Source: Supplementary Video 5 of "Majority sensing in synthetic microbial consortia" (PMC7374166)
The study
The authors build a two-strain Escherichia coli consortium in which the strains communicate by quorum-sensing molecules, and ask how gene expression in each strain relates to the make-up of the population. The cyan strain makes C4-HSL, which induces the repressor LacI-11 in the yellow strain; the yellow strain makes 3OHC14-HSL, which induces the repressor RbsR-L in the cyan strain. Each repressor acts on that strain's own signal synthase and fluorescent protein genes.

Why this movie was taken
It is one replicate of growth in a 'Hallway' microfluidic device, where small cell-trapping chambers sit beside a media flow channel and strain proportions can vary. Both strains were loaded together and supplied with fresh medium without IPTG or ribose. Single panel: phase contrast (grey) merged with sfCFP (cyan) and sfYFP (yellow), each reporting expression in its own strain; cells not expressing their reporter look grey, so grey alone does not identify a strain. ×100 objective, one frame every 6 min, printed clock 0 to 1002 min. Scale bar 50 µm.

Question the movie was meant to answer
How, if at all, do fluorescence and the areas occupied by the cells in the trap change over time?

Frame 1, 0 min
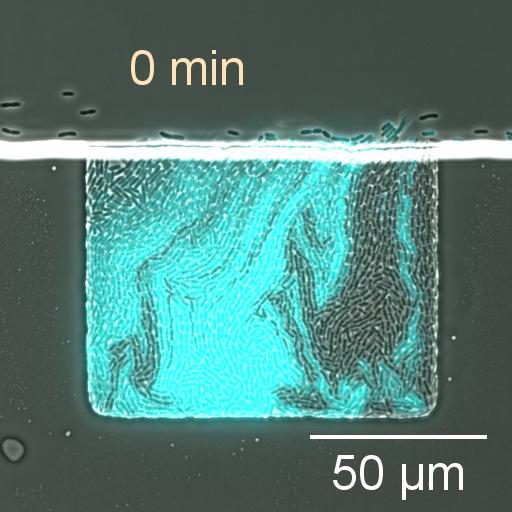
The trap holds a crowded monolayer of two E. coli strains wired for mutual repression. C4-HSL from the sfCFP strain induces LacI-11 in the sfYFP strain, shutting down its 3OHC14-HSL synthase and sfYFP; 3OHC14-HSL in turn induces RbsR-L in the sfCFP strain, shutting down its C4-HSL synthase and sfCFP. Without IPTG or ribose to relieve the repressors, whichever strain signals more strongly should silence the other. Growth pushes surplus cells into the flowing channel, so strain proportions can drift, and the movie asks whether expression follows them.

At the start the consortium is in an sfCFP-on, sfYFP-off state. sfCFP cells fill more than half of the trap, while no sfYFP is detectable. The non-fluorescent cells form a large patch and thin files with sharp borders against bright neighbours. A diffusible signal alone would hardly draw such edges, so these are probably sfYFP-strain lineages repressed by C4-HSL, though non-expressing sfCFP-strain cells cannot be excluded. Files aligned toward the opening fit growth-driven outflow. sfCFP is brightest deep in the trap and fades toward one side of the opening, perhaps because faster growth near fresh medium dilutes it, or because expression differs there; one frame cannot decide.

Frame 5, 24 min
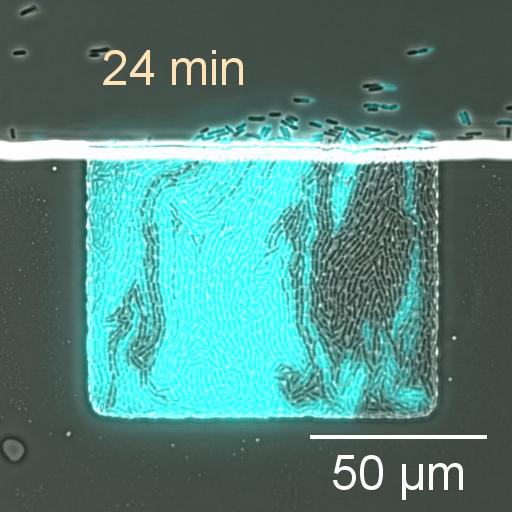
The sfCFP strain is consolidating its on-state: bright cells now reach nearly the whole left and middle of the opening, where dim cells sat at the start. Growth accounts for part of this. Cells near the closed end barely move, while those farther out travel faster, carrying the non-fluorescent file's bend about 20 µm toward the channel in 24 min, as expected when every layer adds its own growth. Dim cells were thus partly expelled and replaced by brighter lineages from deeper in. But sfCFP also rose along the left wall deep in the trap, so transcription probably increased too, consistent with little 3OHC14-HSL and hence little active RbsR-L.

The lost gradient argues against the earlier idea of steady dilution near fresh medium, which should have maintained it.

The non-fluorescent lineages stay sharply bordered, and their large patch persists without gaining sfCFP, strengthening the case for repressed sfYFP-strain cells. sfYFP remains undetectable.

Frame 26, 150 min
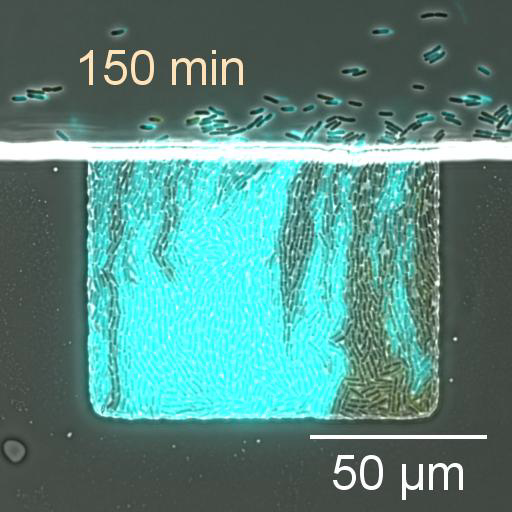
The first sfYFP-strain cells are switching on: faint sfYFP appears around 108 min in the closed-end corner lineage and strengthens there by 150 min. The rise within a non-fluorescent lineage identifies it as sfYFP strain, probably losing LacI-11 repression as the protein is diluted over generations or C4-HSL falls. The neighbouring sfCFP strain remains bright at the closed end, so the switch is not complete. Because signals this small diffuse across the trap in seconds to minutes, a private C4-HSL-free pocket seems unlikely.

Position, not abundance, decides which lineages persist. The large non-fluorescent patch was flushed into the channel, while the small corner clone, anchored at the closed end, grew outward in its place. Another non-fluorescent clone lost its hold there and is now a shrinking sliver inside sfCFP cells.

sfCFP has dimmed again toward the opening. Cells move out at a speed nearly proportional to their distance from the closed end, which means they double about every 30 min at all depths, so faster dilution near fresh medium can explain little of it. Loss of 3OHC14-HSL to the flow would relieve RbsR-L and do the opposite. Differences between the lineages now passing the opening are a likelier cause, but the movie does not show which.

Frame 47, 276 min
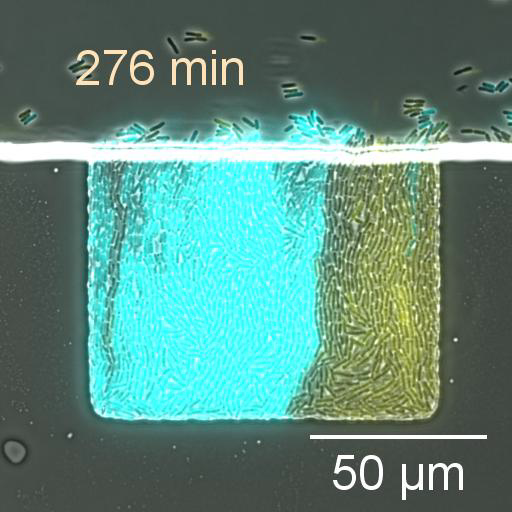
The sfYFP-strain lineage has switched on as a whole while the sfCFP strain stays bright, so neither strain silences the other and both are on side by side. sfYFP rose from the corner outward until it filled most of the block. It is strongest near the far side wall and weakest beside the sfCFP cells; the thin file embedded among sfCFP cells remains dark. This pattern fits C4-HSL still holding LacI-11 active near its producers. I earlier doubted such local differences, but with producers on one side and the channel carrying signal away, a steady gradient can persist despite fast diffusion.

The sfYFP strain also widened its hold on the closed end from about 30 to 43 µm, mostly late, so its own 3OHC14-HSL output should be rising. The enclosed sfCFP sliver lost that wall and was drawn toward the opening, where its remnant is dim, through repression or dilution. The unanchored non-fluorescent clones were expelled.

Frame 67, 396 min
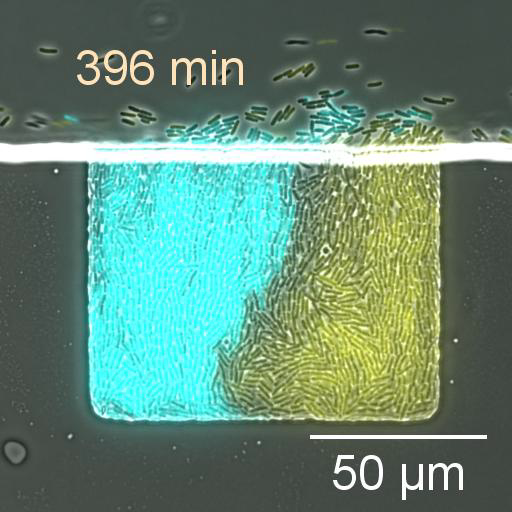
The sfYFP strain is now displacing the sfCFP strain sideways, yet neither shuts the other off. Its hold on the closed end widens from about 42 to 57 µm, fairly steadily from about 290 min, and its front leans farther still, to about 63 µm, a little above that wall; it now fills roughly half the trap. Near the opening the border retreats clearly only after about 354 min, as expected if ownership is decided deep in the trap and carried outward by growth. Obliquely packed sfYFP-strain cells form a jagged front there, so lateral growth pressure probably drives the advance; a growth advantage is possible but unproven.

sfYFP also brightens across the interior, while a dim zone persists beside the sfCFP cells, recovering over roughly 20 µm, and travels with the border. That supports local C4-HSL repression over a fixed place in the trap. sfCFP stays bright up to the interface despite more 3OHC14-HSL producers, so RbsR-L repression appears weak so far, although sfCFP is near the top of the display range and a moderate fall would not show. The dark file and the sfCFP remnant have been expelled.

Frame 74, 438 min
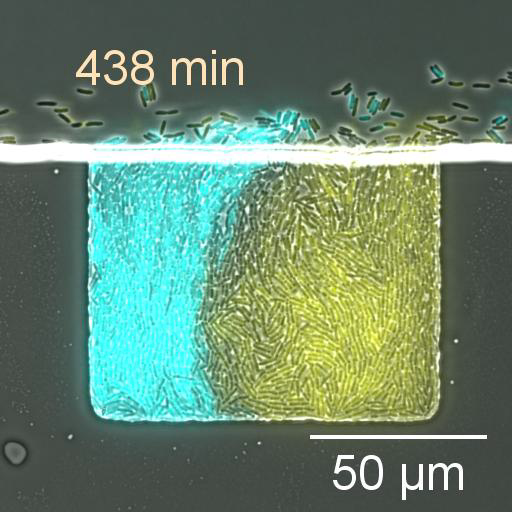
The sfYFP strain grows from just under half the trap to about 60%, mostly by carrying outward territory it had already won. Its hold on the closed end widens only from about 57 to 61 µm, while at mid-depth the border moves about 17 µm into the sfCFP strain, turning the jagged front into a smooth curve. This supports the deep end as the seat of ownership. sfYFP-strain cells there lie at many angles, so sideways growth pressure probably contributes. sfCFP cells stay in files toward the opening, but along the closed end they now lie crosswise or tilted beneath the sfYFP bulge; they may be pushing back, which would explain the small gain at that wall.

The dim band in the sfYFP strain follows the border and narrows slightly, and sfYFP brightens behind it, as expected if fewer C4-HSL producers leave less active LacI-11.

From about 408 min, sfCFP fades toward the opening across the whole width of its column, and slightly in the layer along the closed end, while cells between stay bright. Cells near the opening divide only somewhat faster, so dilution alone is unlikely to be enough. Washing out 3OHC14-HSL would raise sfCFP rather than lower it. RbsR-L repression by 3OHC14-HSL spread across the column is possible, but expression differences between lineages could look the same.

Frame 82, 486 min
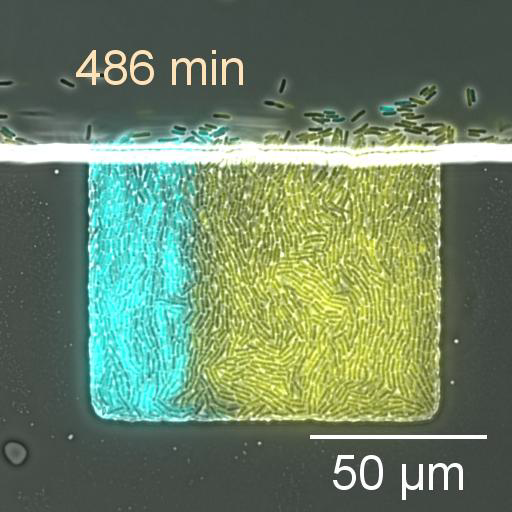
The sfYFP strain now holds about 70% of the trap, as growth finishes carrying its earlier gains to the opening. There the border retreats about 22 µm into the sfCFP strain, mostly before 468 min, leaving two nearly straight columns. The closed-end hold advances from about 61 to 69 µm, at about the same pace as its main advance before 396 min, so the strain is still winning new territory at its source. As the curve is flushed out, further gains should depend on what happens at that wall.

The dim band in the sfYFP strain thins and brightens, consistent with fewer C4-HSL producers and less active LacI-11.

sfCFP now weakens deep inside too, although the strain remains clearly on. A fade throughout the column is hard to ascribe to dilution near the opening, because the strain had held its brightness at this growth rate before. A majority of 3OHC14-HSL producers could be partly activating RbsR-L throughout. At mid-depth sfCFP is also perhaps a fifth lower near the interface than along the side wall. That would fit a signal somewhat stronger near its producers, but less overlapping glow from fewer bright neighbours could also contribute.

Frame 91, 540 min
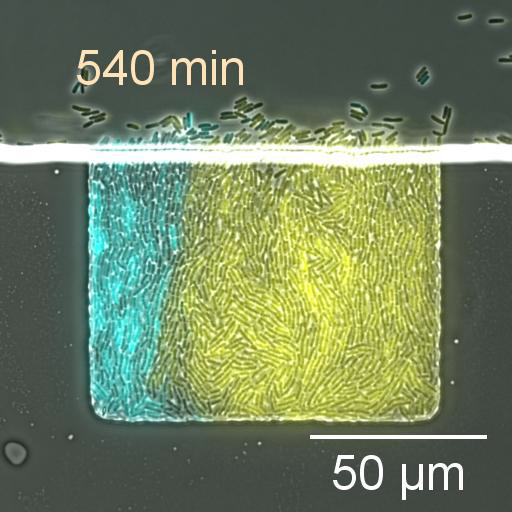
The balance is tipping toward the sfYFP strain: sfCFP falls through its whole column while sfYFP brightens, the reciprocal change expected from mutual repression. With about three-quarters of the trap now producing 3OHC14-HSL, active RbsR-L is probably lowering transcription in the sfCFP strain. Growth would then dilute the existing sfCFP, most strongly near the opening, where cells are now dimmest. Neighbouring cells fade unequally: a few bright cells and a patchy strip along the side wall persist among dim ones, suggesting lineage differences or noisy repression of a shared signal. Such loss cell by cell makes reduced overlapping glow an insufficient explanation.

The sfYFP strain also advances again from deep in the trap. The border there retreats about 8–10 µm into the sfCFP strain but hardly moves at the opening, so a new slanted front is forming that outflow should carry outward.

The dim band in the sfYFP strain has nearly vanished near the opening but remains beside the deep border, where newly advancing cells may still carry LacI-11.

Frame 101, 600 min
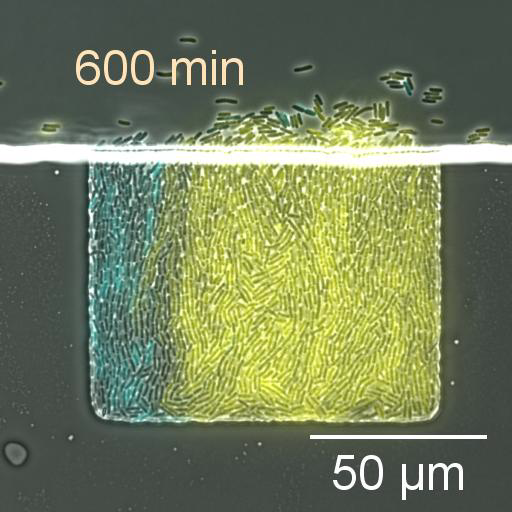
The sfCFP strain is now being silenced almost throughout its column, while sfYFP stays strong and becomes more even. The last bright sfCFP patches rode outward and had left the trap by about 590 min, and dimmer cells from deep inside replaced them. Cells at the closed end also faded, leaving only scattered brighter ones. By the later part of this interval sfCFP is halving roughly every 30 min, about as fast as the column's own cells double (near 30 min, from their outward movement). That is what growth dilution gives once synthesis has almost stopped, so RbsR-L repression is probably now close to complete; less C4-HSL should in turn free the sfYFP strain further.

Near the opening the border retreats about 8 µm into the sfCFP strain, as earlier deep gains are carried outward. But the leading sfYFP file lost its anchorage: its inner end moved about 20 µm outward, and non-fluorescent cells now lie behind it and beside the main sfYFP block. They may be repressed sfYFP-strain cells, but the sharp edge also allows silenced sfCFP-strain cells. Fluorescence therefore no longer cleanly measures strain territory, and my reading of the dim band as purely sfYFP strain is less secure.

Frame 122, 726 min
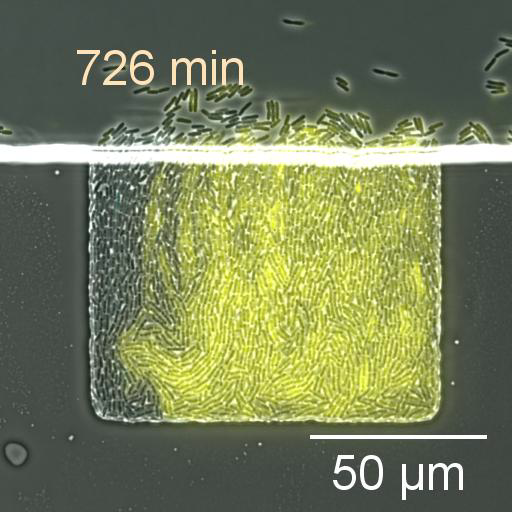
The consortium has flipped: the sfCFP strain is now almost wholly silenced and sfYFP dominates, the reverse of the starting state. The remaining sfCFP continues the same smooth decline, halving about every half hour, is faint by 642 min and survives only as traces by 726 min. The column that lost it still grows, its cells doubling in just under 30 min by their outward movement. This fits RbsR-L repression followed by dilution rather than loss of the strain. sfYFP now stays bright right up to some non-fluorescent neighbours, as expected with little C4-HSL left to activate LacI-11.

Territory has not followed expression so simply. The silenced column buckled around 642 min into a bulge of crosswise cells, pushing the border back until outflow carried it away by about 708 min. Deep inside, sfYFP cells advanced as a wedge, but non-fluorescent cells kept the closed end beneath it, so the wedge rode about 20 µm outward. Closed-end gains are therefore less secure than I implied.

The wedge also trapped non-fluorescent cells, now drawn into files among sfYFP cells; their strain remains uncertain.

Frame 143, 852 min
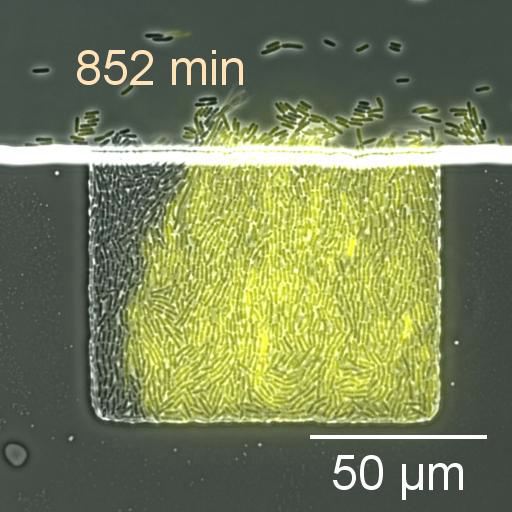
The flipped state is holding: the sfCFP strain stays silenced, and sfYFP keeps its level in the interior while becoming more even right up to the border, so the dim band expected from local C4-HSL repression has not returned. With few producers left and their synthase presumably repressed by RbsR-L, LacI-11 activity in the sfYFP strain is probably low and no longer limits expression much.

Outflow carried the sfYFP wedge to the opening and out by about 792 min, followed by the non-fluorescent file it had trapped. That file stayed dark beside bright sfYFP cells, which favours silenced sfCFP-strain cells over repressed sfYFP-strain ones, though its stay was too short to prove it.

The sfYFP strain then narrowed the silenced column's hold on the closed end from about 20 to roughly 12 µm by about 815 min. Silenced cells spread back along that wall beneath the sfYFP cells, regaining about 15 µm by 852 min. The column still grows: from 810 min its cells swelled sideways at mid-depth, and the bulge rode outward, widening the column near the opening to about 26 µm with tilted cells. Silencing therefore has not stopped growth, and territory fluctuates mechanically while expression stays steady.

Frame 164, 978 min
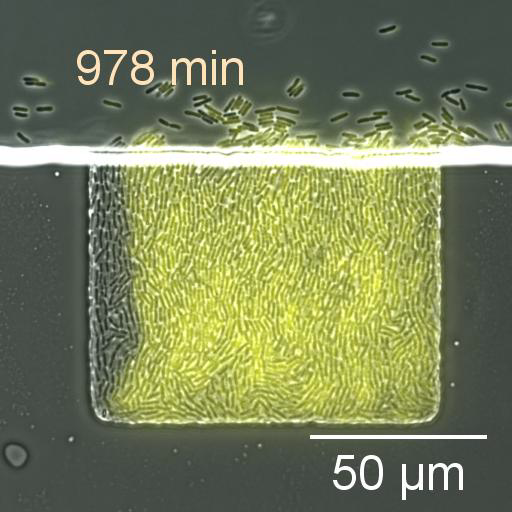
The flipped state persists, and the sfYFP strain is now squeezing the silenced column out from its root. Outflow carried the column's bulge into the channel by about 894 min. The column's hold on the closed end then shrank, mostly after that, from about 15 to 5 µm, so the ground it had regained there was soon lost. sfYFP cells now hold nearly 90% of the trap. The silenced cells still grow: crosswise cells deep in the column from about 912 min have left it wider above its root, around 13 µm, than at its base. If the base is lost, outflow should expel the whole lineage.

No sfCFP returns and no lasting dim band appears in the sfYFP strain, as expected with abundant 3OHC14-HSL and little C4-HSL. Unusually bright sfYFP lineages rode outward and left by about 936 min. sfYFP stays about a quarter weaker near the opening than at mid-depth. The cells' outward movement implies doubling in about 29 min near the opening and 37 min near the closed end, so faster dilution there could account for most of this. Renewed LacI-11 repression should instead follow the border.

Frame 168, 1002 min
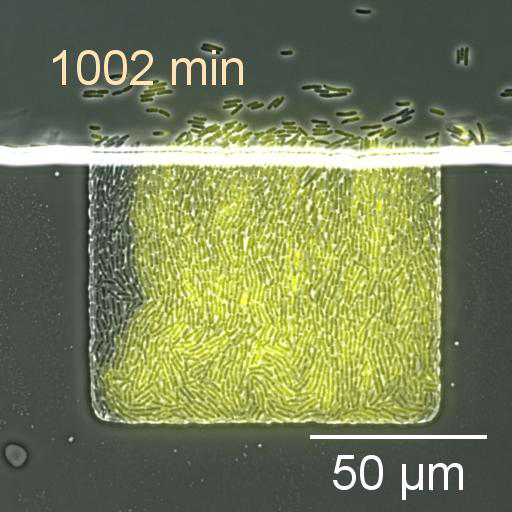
The sfYFP strain has almost cut the silenced column off from its anchorage. sfYFP cells packed at many angles near the closed end pressed toward the side wall, narrowing the column's root from about 5 to 3 µm or less, with perhaps a few dark cells left in the corner. The column's bulge rode about 10 µm outward in 24 min, so the column widens near the opening even as it loses its source. The movie ends before expulsion, but outflow should now favour it.

The silenced cells regain no sfCFP, and sfYFP stays bright at their border, consistent with strong RbsR-L and weak LacI-11 activity. Within the sfYFP strain, brighter and dimmer lineages travelled outward with their cells, and some bright ones now reach the opening. The overall weakening toward the opening is still there, so these lineage differences add to it rather than replace faster dilution as its likely cause.

Overall, expression flipped once the sfYFP strain held a large majority, then stayed flipped while territory kept shifting.

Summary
Two E. coli strains repress each other through diffusible signals: C4-HSL from the sfCFP strain activates LacI-11 in the sfYFP strain, and 3OHC14-HSL from the sfYFP strain activates RbsR-L in the sfCFP strain. Growth, with a doubling time near 30 min, pushes cells into the channel, so lineages anchored at the closed end refill the trap. At 0 min only sfCFP was on. From about 108 min a closed-end corner lineage switched on sfYFP, and by 276 min both strains were expressing side by side. The sfYFP strain then spread sideways, to about half the trap by 396 min and 70% by 486 min. sfCFP faded from about 408 min near the opening and throughout its column by 540 min, then halved about every half hour, leaving only traces by 726 min, while sfYFP rose to a plateau. Because sfCFP fell about as fast as the cells doubled, this fits RbsR-L nearly stopping synthesis, followed by dilution. The silenced column kept growing but was squeezed to about a tenth of the trap, with its root almost severed at 1002 min.

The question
Both fluorescence and area changed, and the dominant reporter reversed. sfCFP cells filled more than half of the trap at 0 min and about two-thirds at 276 min, then about 30% at 486 min, and almost none were still expressing at 726 min. Detectable sfYFP rose from zero to about a third, 70%, over 80% and nearly 90% of the area (276, 486, 726, 1002 min). The movie answers this clearly for fluorescence and for fluorescent area. For strain area it answers only partly, because silenced cells look grey and early or trapped dark cells remain unidentified. It supports expression following population make-up, and in two sister replicates (Supplementary Videos 3 and 4) sfCFP likewise faded once sfYFP cells held about three-quarters of the trap. Without measured signals this cannot prove cause.

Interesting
1. Closed-end position outweighed abundance: the large dark patch was flushed out while a small corner clone took over. In one-exit lanes modelled elsewhere, founders at the closed end end up supplying every cell (PMC10718426). Persistence may depend on founder position and mechanics more than fitness. I am confident about position, less so about equal fitness. Test with constitutively marked strains without signalling, and with traps of different shape.

2. Expression did not track proportion instantly. sfCFP stayed on after the sfYFP strain passed half. At 0 min dark cells covered about 20–28% of the trap with sfYFP off, yet sfYFP was on at about 30% at 276 min. In both sister replicates, dark cells filling more than half the trap at 0 min also began with sfYFP off and turned it on within about 1–1.5 h, so loading history probably sets part of the starting state. In Supplementary Video 3, regrown sfCFP-strain cells regained their reporter only when sfYFP was almost gone. Dilution delay, a threshold or hysteresis could explain these lags; I am fairly sure of the lag, unsure of its cause. Test by holding ratios fixed and approaching them from both directions.

3. A dim zone in the sfYFP strain, recovering over roughly 20 µm, followed the border and shrank as sfCFP fell. The sfCFP strain showed at most a slight dimming toward the interface late on, and near-saturated display could have hidden an earlier one. It suggests a local C4-HSL gradient, though unresolved dark sfCFP-strain cells could contribute; moderately sure. Test with a C4-HSL synthase knockout, a constitutive strain marker and altered flow.

